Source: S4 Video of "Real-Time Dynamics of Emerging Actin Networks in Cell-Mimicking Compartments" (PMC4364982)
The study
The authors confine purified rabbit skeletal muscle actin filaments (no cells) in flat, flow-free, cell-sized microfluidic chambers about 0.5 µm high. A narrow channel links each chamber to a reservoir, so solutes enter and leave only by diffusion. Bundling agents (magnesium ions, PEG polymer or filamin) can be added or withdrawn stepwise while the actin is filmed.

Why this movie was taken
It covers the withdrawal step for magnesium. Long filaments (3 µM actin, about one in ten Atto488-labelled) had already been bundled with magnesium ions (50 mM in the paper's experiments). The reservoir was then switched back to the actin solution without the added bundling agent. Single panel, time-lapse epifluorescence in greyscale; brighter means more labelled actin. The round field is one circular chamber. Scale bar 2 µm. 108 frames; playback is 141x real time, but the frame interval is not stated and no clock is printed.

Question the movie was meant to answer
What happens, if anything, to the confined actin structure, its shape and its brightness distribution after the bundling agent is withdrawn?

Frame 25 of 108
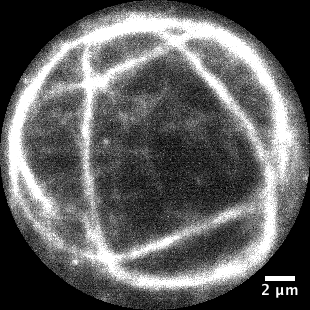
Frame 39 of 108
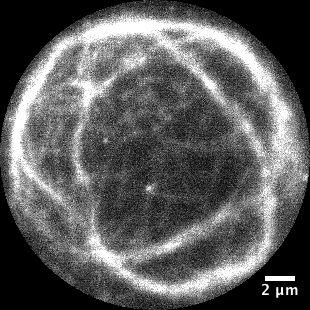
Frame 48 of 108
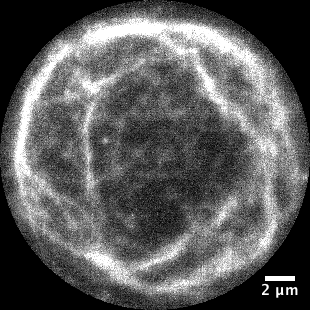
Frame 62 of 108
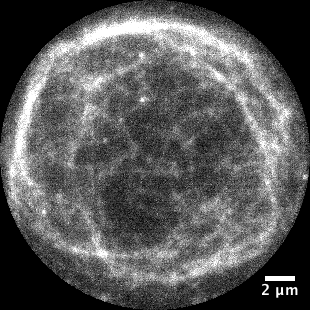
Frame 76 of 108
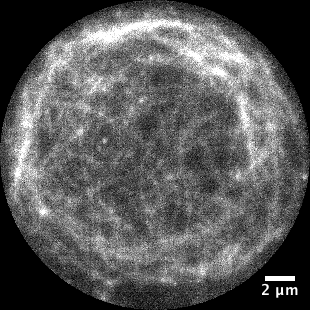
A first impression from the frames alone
Chords may act as fences: released actin fills the outer sectors first and reaches the centre only as the chords dissolve. Seen: haze and fine threads build up between the left chord and wall, then between the lower chord and wall (frames 34-56), while the centre stays dark with a fairly sharp edge along the remaining chords, clearest at frames 49-52. The notes' centre-to-outer ratio is still 0.43 at frame 48, then rises to 0.52 at frame 62 and 0.69 at frame 76, as the left and lower chords break up. Established: the chamber is only about 0.5 µm high, and long filaments move slowly and cannot pass through one another. Inference: a bundle taking up much of that height could divide the chamber into compartments for filaments while ions pass freely, so the bundle pattern would control where released actin goes. The notes explained the dark centre only by slow diffusion near the source. A preference of filaments for lying along the wall is another alternative.

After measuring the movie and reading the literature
Dark centre predates the bundles; no fence shown
As bundled actin falls apart in a flat round chamber, loose filaments fill the rim well before the centre, but this one chamber already had a darker centre before its bundles formed, so the movie does not show that the bundles act as fences.

The tests that would decide this question, following single filaments at chords and varying chamber height, could not be run. What follows rests on one chamber.

When magnesium is withdrawn, the bundles thin and release filaments. The first reader saw loose actin fill the spaces between chords and wall first, with a dark centre until the chords broke, and proposed that chords act as fences.

The order of filling is real. All four outer sectors measured reach half of their final brightness at frames 15-41, the centre at frame 64, with little change in total brightness. The edge of the dark area follows two of four chords; at the upper-left, haze lies inside chords that are still intact.

The fence reading did badly in three tests. First, brightness is higher just outside chords than just inside, but with the gradient and bundle halo fitted, only one of four chords keeps a positive step at frames 45-52, and a small one. The fit is noisy: one chord gave a positive step at frames 29-44, and S1 frames without the network gave values nearly as large. Second, filling does not follow the nearest chord. The right chord survives almost to the end, yet its inner side fills before the inner sides of the left and lower chords, which break. Actin could still reach it from elsewhere. Third, the bundling movie S1 shows the same chamber before magnesium. With some bright threads but no chord network, the centre is already at 0.62-0.65 of outer brightness; the withdrawal movie has 0.64 at frame 76. In the PEG movie the dark centre outlives most of the fading chords.

The simplest account, inferred, is that long filaments (mean 56.7 µm) in a roughly 20 µm chamber lie near the rim and their bundles release them there. The paper plots a central dip before and during PEG bundling and a flat profile afterwards (Fig 7c,d). It does not discuss barriers, and my searches returned no paper that does.

Some results go against this account. After disassembly the centre fills further than before bundling, to 0.79 here and 0.92 with PEG, so a fixed rim preference is not the whole story. At frames 46-52 the centre is darker (0.43) than before bundling, though display scaling may differ. In one event the lower chord bowed outward and left the swept area as dark as the inside, but the inside dimmed too, and tethered filaments would look the same. A partial fence therefore remains possible, but this movie does not show one.

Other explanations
1. Chords as a partial fence for long filaments, about 20%. For: scalloped edge at 2 of 4 chords; left +10 at frames 45-52 and upper-left +23 to +43 at frames 29-44; one sweep that left the swept area as dark as the inside; the centre is darker with chords than before them. Against: no consistent step across the 4 chords; inner filling does not follow the nearest chord's opening; haze and threads inside intact upper-left chords; a dark centre in S1 without the network. Crossing is untested.
2. Haze tethered to its parent chord and moving with it: explains the sweep and the inner slope as well as a fence would; untested, counted within the main explanation.
3. Optical halo as the main cause, about 5%. Against: out/in is only 1.01-1.09 at 3 of 4 chords in frames 1-3.
4. Magnesium leaving the rim first, under 5%. Against: S1 Text uses 2000 µm²/s for one agent, which I take to be Mg because symbols are lost; exchange would be far faster than the minutes-long delay.

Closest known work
PMC4364982 (source; the only paper opened): same experiment. Fig 7c,d plots a central dip before and during PEG bundling and a flat profile after. What it leaves out is any discussion of outer-first filling after Mg withdrawal or of chords as barriers; the second is not shown here either.
Seen only as abstract openings, not opened: PMC4556452 (bundling kinetics and reversibility of Mg-bundled F-actin on micropillars; no closed chamber in what was read); PMC8341456 (cation-induced changes in actin-microtubule networks in microfluidic chambers); PMC6938498 (fd-virus liquid crystals in quasi-2D chambers; boundary-set orientation, no bundles); PMC7680900 (confinement shapes fascin-actin bundles in vesicles).
Searches 26-28, 31-34 and 39 returned no paper on actin bundles acting as fences for loose filaments in vitro; they cover titles and abstracts of open papers only.

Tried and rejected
Raw inside/outside ratio at chords: positive, but cannot separate a step from the centre-to-rim gradient; replaced by a trend-plus-halo-plus-step fit, which is unstable between windows and reaches -36 to +31 in S1 without the chord network, so it excludes only a large, consistent step. Brightness against angle at fixed radius was dominated by the chords. The sweep search found one usable event; wider cuts and a mask-based sector measure did not conserve signal. Zooms for threads crossing chords: some threads inside and outside meet the same chord, but crossing cannot be told from ending on it. The lower inner box contains the chord until about frame 8, so only later values were used. Two of five stuck-spot positions tried were not clear matches between S1 and S4 (one was weak before bundling; one lay on a bundle), leaving three.

